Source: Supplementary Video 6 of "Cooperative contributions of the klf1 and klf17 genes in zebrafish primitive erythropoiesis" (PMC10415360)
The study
The authors use CRISPR-Cas9 to make zebrafish lacking klf1, klf17 or both. These genes encode Krüppel-like transcription factors expressed where the embryo's first (primitive) red blood cells form. They ask what the two genes do in the production and maturation of these cells.

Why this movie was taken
It shows blood circulation in the intersegmental vessels (ISVs) of a klf1-klf17 double mutant at 3 dpf (days postfertilization). The authors used a high-speed camera to count circulating blood cells in these vessels; Supplementary Video 5 is the wild-type counterpart. The larva was anaesthetised with tricaine and mounted in methylcellulose. The frames are a single greyscale panel that looks like transmitted light; no fluorescent marker is described for this movie. No clock, scale bar or label is visible in the frames supplied, and frame rate, playback speed and scale are not stated.

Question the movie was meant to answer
How many blood cells pass through the intersegmental vessels of a double mutant, and how do they move, for comparison with wild-type?

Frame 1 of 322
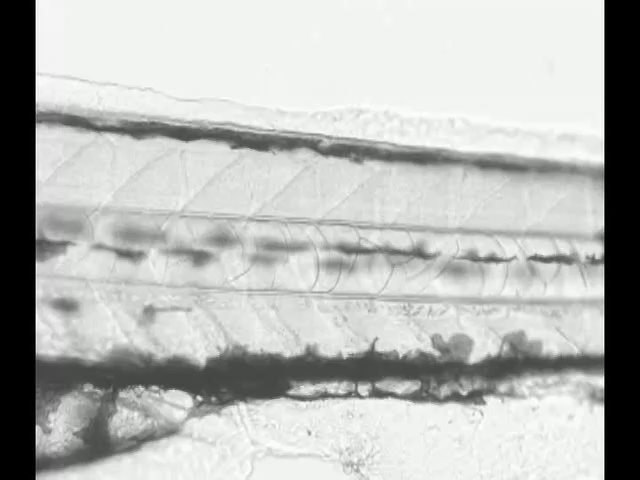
The trunk circulation of a 3 dpf larva is being tested for how many primitive red cells it carries. The heart drives blood tailward through the dorsal aorta, just beneath the notochord. Intersegmental arteries then carry some of it dorsally between the muscle segments to a longitudinal vessel above the neural tube, and intersegmental veins return it to the cardinal vein. These vessels are so narrow that red cells normally pass nearly in single file, which makes them countable.

At this age, the circulating red cells are mostly primitive erythrocytes. Klf1 in other vertebrates activates globin, membrane and cytoskeletal genes; losing it together with klf17 could therefore reduce cell number, alter cell shape and deformability, or both. Vessel patterning or heart output could also change the count, so fewer passages would not by themselves prove fewer cells.

The mutant has a well-formed trunk: chevron-shaped myosepta point headward, to the left, and large vacuolated cells fill the notochord between its paired sheath lines. Small dark, elongated bodies line up beneath the notochord, probably blood cells in the aorta. No intersegmental vessel is visibly packed with cells, but pale, unlabelled cells are easily missed and one frame cannot show flow.

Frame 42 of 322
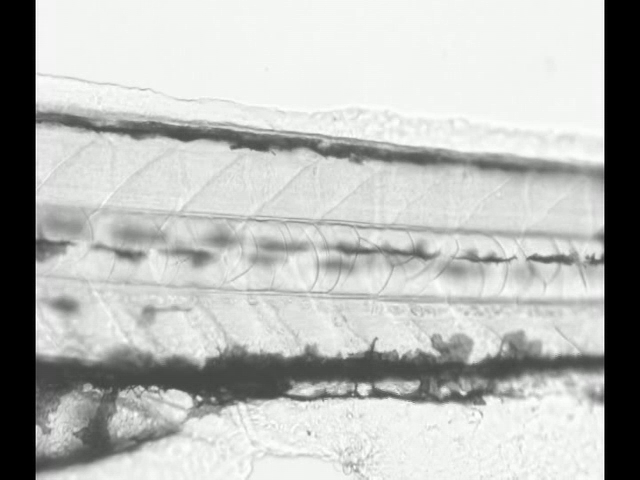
The double mutant's heart is driving blood cells round the complete trunk loop, including the intersegmental vessels. Beneath the notochord, aortic cells advance tailward in regular pulses of about 12 frames. They creep forward at about one-fifteenth of a muscle-segment length per frame, surge at about one-third, and never reverse. Cells return headward in the cardinal vein at a nearly constant speed, so the heartbeat's pulse is largely lost by the time blood reaches the vein. If this heart beats near the 186 per minute reported at 3 dpf [PMC9251365], one beat lasts about a third of a second, but tricaine could slow it.

Between the muscle segments, single cells and short files climb from the aorta in some vessels and descend in others, which identifies arteries and veins by their flow. About two dozen passages can be picked out across ten vessels in this interval, a minimum because many cells are pale, fast or overlapped by the vessel on the other side of the body.

Losing both genes has therefore abolished neither circulating cells, most of them probably primitive erythrocytes, nor their entry into the narrow branches. Whether fewer enter than normal needs the wild-type larva.

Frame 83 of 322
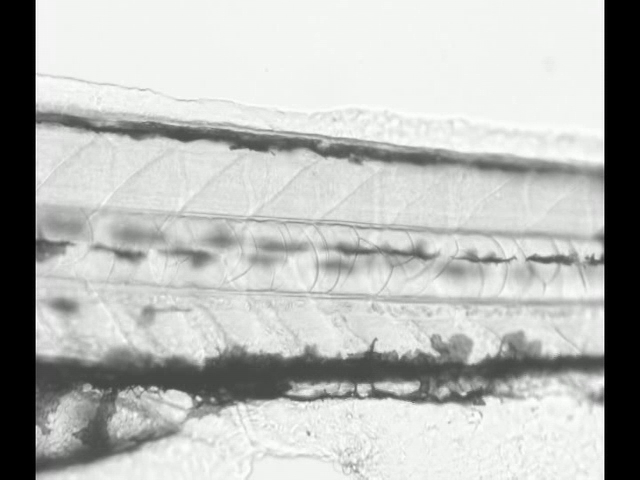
The mutant's aorta carries its cells in uneven trains, and its intersegmental vessels share them unequally. A loosely spaced stretch of aorta gives way by about frame 65 to a close-packed train, many cells lying steeply across the vessel, before the row loosens again. The heartbeat pulses continue unchanged at about 12 frames. The cells' visibility scarcely follows the beat, and their spacing travels with them. A column of blood that slows as a whole does not bunch its cells, so the trains probably enter the trunk already clustered.

In one intersegmental vein, a file of at least four cells descends between about frames 50 and 85. The next vein tailward carries one cell down, which reaches the aorta's level near frame 51, and then nothing until another enters at the very end. Neighbouring veins fed from the same dorsal longitudinal vessel thus receive very different numbers.

For the mutant, this means that neither one view of the aorta nor one branch is a fair measure of cell supply. Crowding shows local density, not the size of the total pool. A count needs many vessels over many beats.

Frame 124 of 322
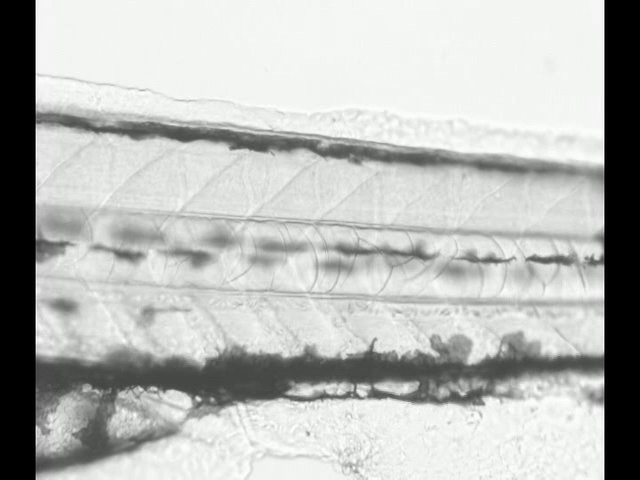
The mutant's dorsal vessel is sorting cells among the intersegmental veins. One artery sends a run of cells up from the aorta, densest from about frames 100 to 125. At the top they turn headward along the longitudinal vessel. The next vein in their path takes a single cell, which enters near frame 80 and needs about 27 frames, just over two heartbeats, to reach the aorta's level. Several later cells arrive at this vein's mouth and continue past it. Some could belong to the overlapping vessel of the other side, but a branch plainly need not fill in proportion to the cells passing it.

Such sorting is expected where flow through a branch is weak. In other zebrafish larvae, plasma skimming leaves intersegmental vessels with a lower concentration of red cells than the aorta [PMC9251365]. Slow flow in this vein could therefore leave it cell-poor even if the blood were normally stocked.

Below, the aorta keeps pulsing tailward and carries resolvable cells throughout, in short groups separated by clearer plasma. The intact-looking trunk does not argue against anaemia, because zebrafish with deficient red cells can survive to the larval stage [PMC10281259].

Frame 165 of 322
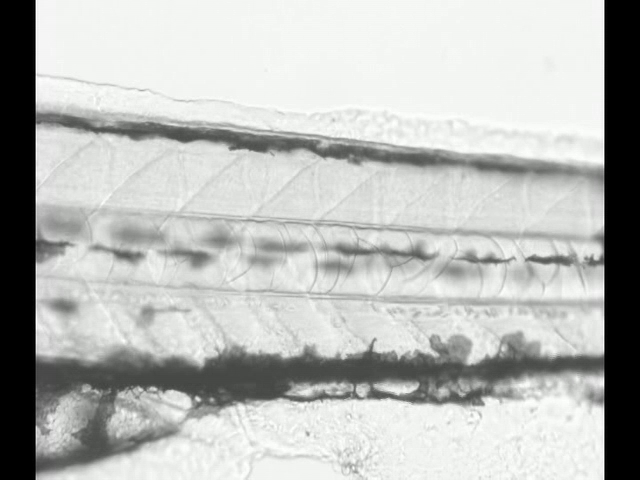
A cell briefly blocks one of the mutant's intersegmental arteries, then the vessel clears itself. At about frame 142 a cell, or a close pair, stops beside the middle of the notochord. It hardly moves for about 11 frames, almost one heartbeat, while the aorta beneath goes through its next surge. No cell passes it. Near frame 153 another cell comes up from below, and the group moves off dorsally together. These vessels are about one cell wide, so a cell that sits askew, touches the wall or deforms poorly can hold up those behind it. One brief arrest cannot tell these apart, or show that the mutation caused it.

Other branches keep running. The vein headward of this artery takes in at least three cells in quick succession, its busiest spell so far, and a tight cluster descends the next vein headward.

The aorta remains well supplied, with many steeply oblique profiles. In wild-type zebrafish, circulating erythroblasts change from rounded to lentiform cells between 1.5 and 2 dpf [PMC3001437], and a flattened cell looks like a rod edge-on. Some mutant cells therefore have probably flattened, but normal maturation cannot be judged at this resolution.

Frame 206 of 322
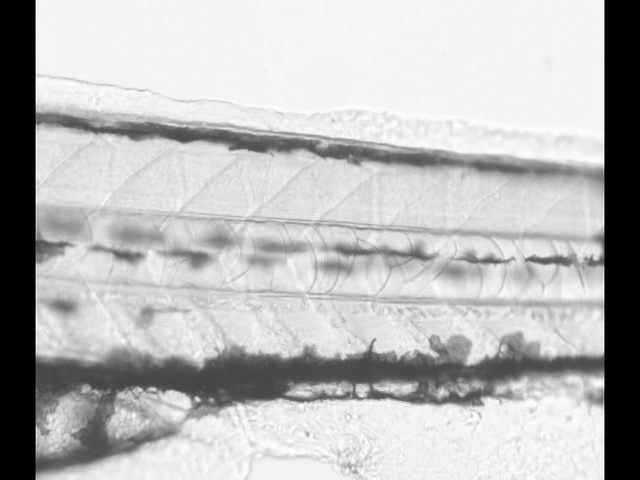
Some of the mutant's intersegmental vessels run empty while its heart keeps beating. One artery in the tailward trunk, which had been passing cells at most beats, carries almost none from about frame 155 until a close group of about three rises through it near frame 200. A vein farther headward passes one cell down around frame 185, then falls quiet. Meanwhile the aorta surges about every 12 frames as before and stays stocked with cells, and another artery, two segments headward of the emptied one, carries several cells up.

The lull is therefore local. It does not reflect a missed heartbeat or blood running out of cells. Cells probably reach each branch by chance as clusters and gaps pass its mouth, with plasma still flowing between them, though plasma itself is invisible here. The temporary stop seen earlier shows that a held-up cell could do the same, but none is seen blocking the emptied artery.

Gaps of three or four heartbeats in one vessel mean that a short count can miss a working vessel altogether. Low cell supply in a mutant would lengthen such gaps, but so would weak flow into the branch.

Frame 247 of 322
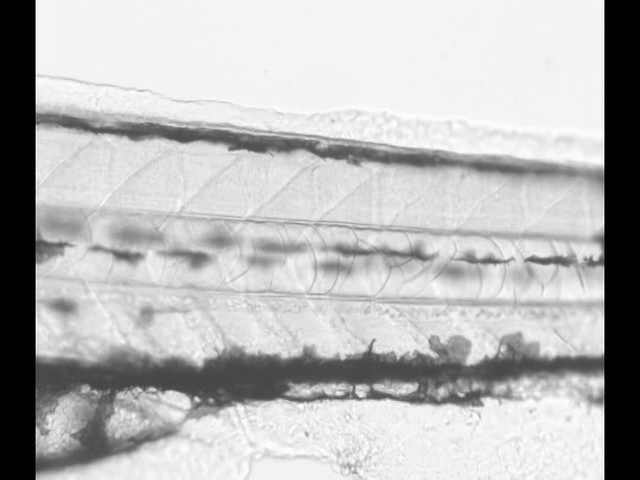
Cells return to the mutant's quiet intersegmental vein after a spell with almost none. From about frame 218 a cell creeps around the bend from the dorsal longitudinal vessel into this vein. By frames 224 to 226 it is drawn out and curved to fit the turn. By frame 228 two cells are descending separately, and others follow. The leading cell may have delayed those behind it, or may simply be the first to arrive. Either way, these mutant cells can bend through a tight corner and keep going.

The tailward artery that had emptied now lifts cells again, mostly one at a time and about one per heartbeat. The sparsely used vein sends one cell down over nearly three beats, and near the end takes in another. Cells in intersegmental vessels do not all keep to the pace of the aorta: their speed depends on the branch, the cells ahead and the turns they meet.

The aorta still pulses tailward every 12 frames or so, and the cardinal vein returns blood steadily headward. Tricaine can slow the zebrafish heart, so the flow rate cannot be assigned to genotype alone.

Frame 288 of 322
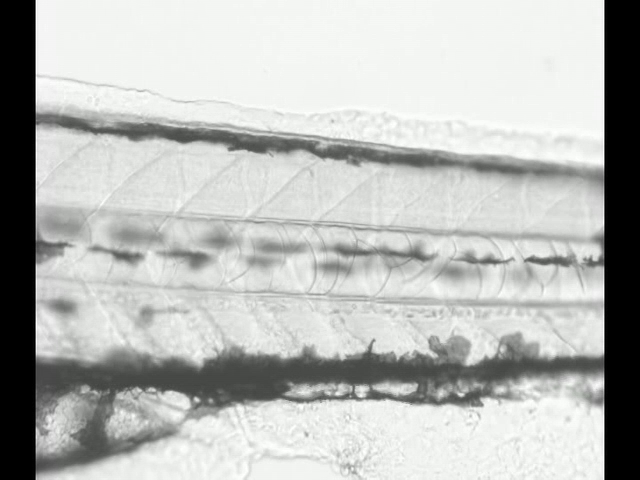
A mutant blood cell folds over a fork in the vessel network before choosing a branch. Around frame 277 it reaches the dorsal mouth of the sparsely used intersegmental vein and slows almost to a stop. From about frames 281 to 285 it is stretched in a bent shape across the fork, part of it in each arm of the longitudinal vessel. By frame 288 it has drawn together and begun sliding down into the vein. Opposing pulls from the two arms could pin a cell there, and weak flow into the vein would prolong the wait. The cell bends and recovers without breaking, so it retains some deformability, though only measurement could show whether that is normal.

Elsewhere passages are frequent. A close file of at least four cells descends a headward vein from about frames 268 to 284, and the tailward artery lifts groups of cells between about frames 250 and 275. Within these groups some cells travel close together and others draw apart.

The aorta carries separate cells throughout, in mixed lengthwise and tilted profiles, and the 12-frame pulse continues. The cells do not merge into a lasting clump.

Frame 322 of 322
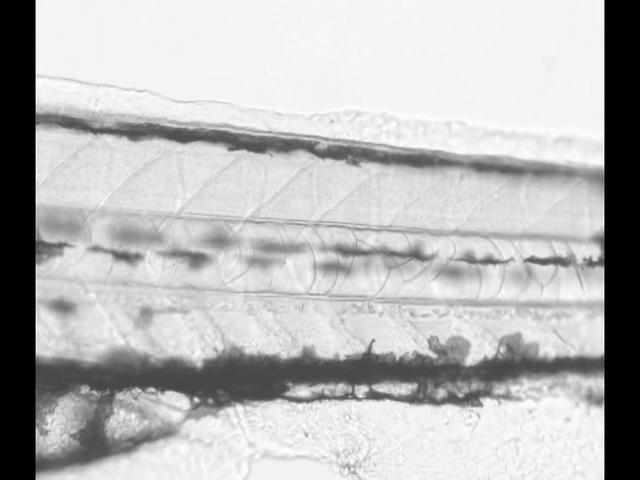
The double mutant's heart is still moving cells through the aorta and its branches when the movie ends, with the pulse unchanged at about 12 frames. The cell that was held at the fork descends its vein as a compact, lengthwise body and nears the aorta's level after about 30 frames. The tailward artery lifts several more cells, and short files keep descending other veins. The aorta stays well stocked, with no decline over some 26 beats.

The wild-type larva filmed for comparison puts this in context. Its intersegmental vessels also range from sparse to crowded, and a cell nearly stops in one of them, so uneven filling and brief hold-ups are not peculiar to the mutant. Its busiest branches are much busier, however, passing at least 10 to 16 cells per 100 frames, against at most about 9 counted in any mutant vessel. Its aortic blood also travels farther with each beat, at least three segment lengths against about two.

Fewer mutant passages are thus likely in this pair of larvae. The movie alone cannot say whether the blood holds fewer cells or whether weaker flow brings fewer past.

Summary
In this larva the heart drives blood tailward in the dorsal aorta beneath the notochord. Intersegmental arteries carry part of it to a dorsal longitudinal vessel, intersegmental veins bring it down, and the cardinal vein returns it headward. No clock is shown, so times are frame numbers. The double mutant has orderly muscle segments and a vacuolated notochord. By frame 42 its cells, probably mostly primitive erythrocytes, are moving through the whole loop. The aorta surges about every 12 frames, never reversing, for some 26 beats, while the cardinal vein flows steadily. Single cells and short files rise in arteries and descend in veins throughout. By frame 83 neighbouring veins differ sharply in supply, and by 124 several cells pass one vein's mouth for each that enters. From about 142 to 153 a cell, or close pair, halts in one artery and is then released. Between 155 and 200 a tailward artery runs almost empty despite unchanged beats. Near 222 a cell curves into a quiet vein, and flow of cells resumes there. From 277 to 288 another folds across a fork before entering the sparsest vein, which it descends by the end. The aorta shows no lasting decline or blockage.

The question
Cells do pass through the mutant's intersegmental vessels. About 23 to 30 passages could be picked out per interval across ten vessels, a minimum because pale, fast or overlapping cells are missed. In the nine most legible vessels the rate ranged from about 2.5 to 9 per 100 frames, averaging about 7, or just under one per heartbeat in each vessel. They move singly or in short files, up arteries and down veins, with gaps of several beats and occasional stops. In the wild-type counterpart, six legible vessels gave about 2.4 to 16 per 100 frames, averaging about 10, and its crowded vessels are undercounted most. The mutant therefore probably passes fewer cells, but this is one larva of each kind. Its aortic blood also advances only about two segment lengths per beat, against at least three in the wild-type, with beats of about 12 and 11 frames. Lower flow could reduce passages even if each volume of blood held as many cells.

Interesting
First, slower flow may confound the cell count. Confidence in the speed difference for this pair is high, but in a genetic cause low. Embryos with experimentally lowered haematocrit kept normal caudal artery flow [PMC10721208], so anaemia alone need not slow the aorta. Dividing passages by plasma flow, measured with a tracer at matched tricaine dose and temperature in several larvae, would separate cell concentration from flow.

Second, mutant cells sometimes stop, yet also fold over a fork and curve round a bend. Confidence in these events is high; in altered deformability, low, because a wild-type cell also nearly stops. Transit times and stop frequency in matched vessels, with microfluidic constrictions, would test it. Stained smears would test whether the elongated profiles are normally mature cells.

Third, neighbouring branches fill very unequally while the aorta stays stocked. Confidence in the inequality is high; in plasma skimming as its cause, moderate, since skimming into these vessels is known in other larvae [PMC9251365] but plasma is invisible here. Labelling red cells with gata1:DsRed, after confirming that the reporter still works in mutants, and adding a plasma tracer would show whether sparse vessels are skimmed or poorly perfused.

